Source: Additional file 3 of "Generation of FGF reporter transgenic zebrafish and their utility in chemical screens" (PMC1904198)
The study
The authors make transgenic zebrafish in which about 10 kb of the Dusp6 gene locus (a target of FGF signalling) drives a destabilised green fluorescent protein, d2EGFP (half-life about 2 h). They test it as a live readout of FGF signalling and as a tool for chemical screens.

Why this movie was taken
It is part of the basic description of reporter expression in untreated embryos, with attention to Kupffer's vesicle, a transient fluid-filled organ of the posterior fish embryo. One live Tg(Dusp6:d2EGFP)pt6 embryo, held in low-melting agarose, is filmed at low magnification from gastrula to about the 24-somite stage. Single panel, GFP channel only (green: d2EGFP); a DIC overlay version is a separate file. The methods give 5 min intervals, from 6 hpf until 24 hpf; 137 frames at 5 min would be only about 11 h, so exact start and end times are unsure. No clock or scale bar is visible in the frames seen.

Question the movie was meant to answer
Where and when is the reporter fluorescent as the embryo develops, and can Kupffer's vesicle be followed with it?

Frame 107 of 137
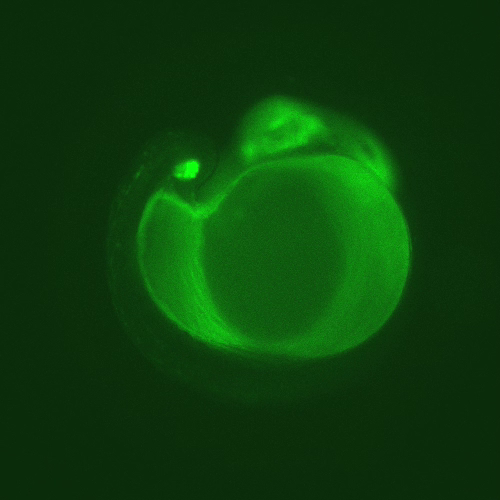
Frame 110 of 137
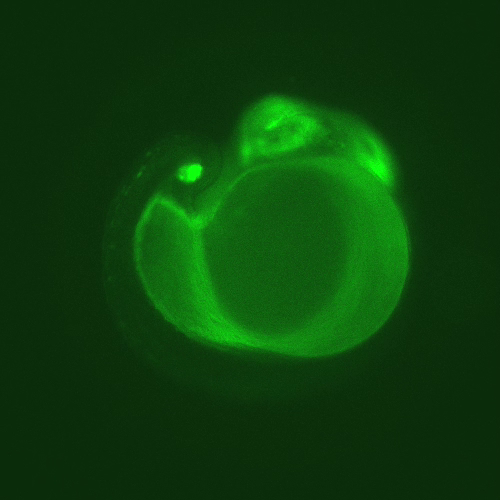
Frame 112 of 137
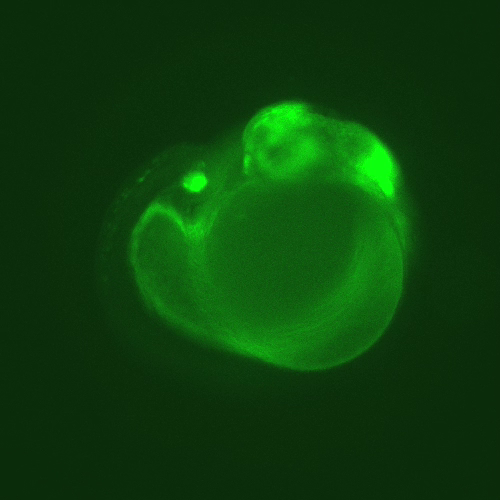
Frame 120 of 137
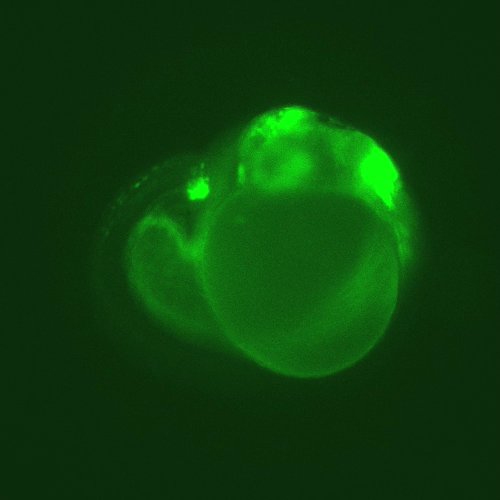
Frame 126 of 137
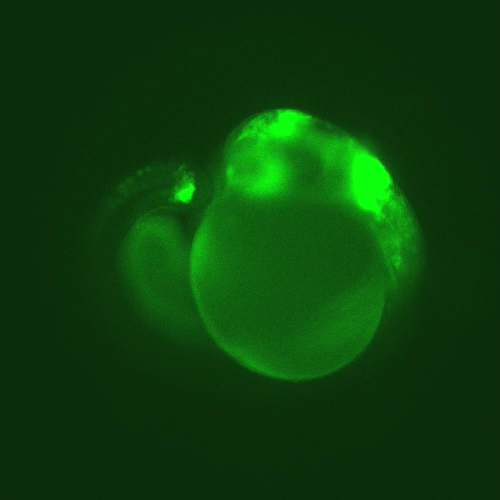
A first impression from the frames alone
Vesicle cells keep a strong FGF-reporter signal long after the lumen has gone. Frames: the hollow is lost between about frames 102 and 105, and the compact cluster stays one of the brightest structures until it blurs around frame 130. At the nominal 5 min per frame that is about two hours, roughly one d2EGFP half-life, and longer if the interval was larger. No matching fall is seen. Inference: Dusp6-driven transcription probably continues after the vesicle's left-right role ends, so FGF response may belong to the cells' next state. Tighter packing, stable protein and saturation could hide a decline, so this remains unproven.

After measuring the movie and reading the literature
Collapsed Kupffer's vesicle cells keep their reporter glow
In one fish embryo followed for about two hours after its left-right organ closed, the packed former organ cells kept a short-lived FGF-linked fluorescent signal without the overall halving expected if they had simply stopped making it, but whether FGF caused this was not tested.

Kupffer's vesicle is a short-lived ciliated sac that sets left and right in the fish embryo, then closes. Here its lining carries a destabilised GFP driven by a fragment of the FGF target Dusp6. The first reader saw the closed remnant stay bright for about two hours and inferred continuing FGF response. The tests that would settle this (new RNA, phospho-ERK, timed FGF inhibition) are not in the movies or in the figures viewed, so the cause is untested.

The observation holds in the one embryo with long follow-up. The hollow fills between frames 100 and 105, and the solid cluster can be followed to frame 130. The main movie is clipped in the cluster. Additional file 4 shows the same embryo, displaced by 17 frames, without clipping there. Its total signal rises by 12-28% in the first six frames, before the embryo turns, peaks about 1.4 times higher, and is 0.92 to 1.15 of the start after 25 frames. Decay with a two-hour half-life would leave 0.49. Correcting for the DIC overlay leaves 1.12 to 1.46 at frame 128, against 0.50. A synthetic decaying cluster gives half the observed signal, so the test can see a decline.

Some measurements speak against synthesis lasting the whole window. From frame 121 to 128 the signal falls to 0.83, just what decay alone gives (0.82), and a less stable correction falls faster. Cells are then leaving the cluster and the embryo is turning and blurring, so the cause of the fall is open. Yolk light drifts by 7% during the rise, and packing clearly raises the peak. A second embryo has few frames after closing: 1.03 at one radius, 0.90 at a wider one, against 0.79 for decay. It is consistent but does not repeat the two-hour claim.

New reporter protein in the first hour is thus likely (0.65, inferred). FGF-driven transcription as its cause is not shown (0.35): stored mRNA fits equally well, and the paper notes that this line is silent in tail bud and somites where FGF is active.

Much is already pictured. Figure 2L and L' shows the closed, bright remnant at 20 somites, labelled KV, with spots streaming from it. Figures 3-5 show no tail tip. A 2025 paper follows labelled vesicle cells through collapse, EMT and migration to the tail tip, which accounts for the cluster and its sprouting. What remains is one embryo's reporter time course, not found in eight searches: a modest lead.

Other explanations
1. Leftover protein only, from collapse on. Against: synthetic decay gives half the observed S4 signal. For: the late segment falls at just the decay rate. About 0.15 as the whole explanation; higher if d2EGFP lives longer in these cells.

2. Stored egfp mRNA translated for a while, then decay. For: predicts a rise followed by a fall at about the protein decay rate, as seen. Nothing here excludes it. About 0.35.

3. Packing and focus. For: peak rises from 54 to 82 while half-maximum area falls from 226 to 143 px, S4 121 to 131; rotation affects main 110-114 and 125-131. Against: the integrated signal also rises. Contributes 0.9; sufficient alone 0.2.

4. Saturation or scaling. Main core is clipped, but unclipped S4 agrees and main background stays at 44. Sufficient alone less than 0.05.

5. FGF-independent activity of the Dusp6 fragment. For: the paper reports no d2EGFP mRNA or protein in tail bud and somites although FGF and dusp6 are active there, so brightness depends on enhancers held. About 0.25, overlapping the best explanation.

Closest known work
Nearest outside paper opened: PMC12211557 (passages). sox17:EGFP and dand5:EGFP time-lapse to about 24 hpf: vesicle cells converge into the lumen around 14 somites, undergo EMT, the labelled main cluster moves to the tail tip and cells sprout from it; labelled cells lie ventral to the notochord at 24 hpf. Same: a persistent labelled cluster and its sprouting. Differs: no FGF reporter and, in the passages read, no destabilised protein. What is left as new is only the intensity time course of a short-lived FGF-linked reporter through collapse, in one embryo.

PMC1904198 (opened, the source): Fig 2L/L' pictures the bright remnant; no time course or decay argument.
PMC12148018 (opened): FGF inhibition blocks lumen formation and early mitoses; earlier stage.
PMC13344959 (opened): preprint, fgf8a in forerunner/vesicle cells; passages read reach 12 hpf.
PMC9869157 (opened): neighbouring non-vesicle sox17 cells become somites; different cells.
PMC5847612 (abstract opening only): live Erk reporter in presomitic mesoderm.

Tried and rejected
Main-movie intensity alone: core clipped.
Saturation as sole cause: rejected with unclipped S4.
Frame matching by whole-frame correlation: plateaus; replaced by cluster tracking.
Offset 16: used in the main-to-S4 scale fit of a check, and that scale was reused for the modelled clipped values in a check. Tracking gives 17; the modelled clipped values are not relied on. A check's S4 sums and a check use 17.
Per-frame DIC correction: its scale drifts; repeated with a fixed fit. Its steeper late fall is reported.
Main measurements before about frame 97 and S2 before about 106: mixed with nearby yolk, not used.
Earlier wording of a two-hour synthesis and of no fall in the second embryo at any radius: withdrawn.

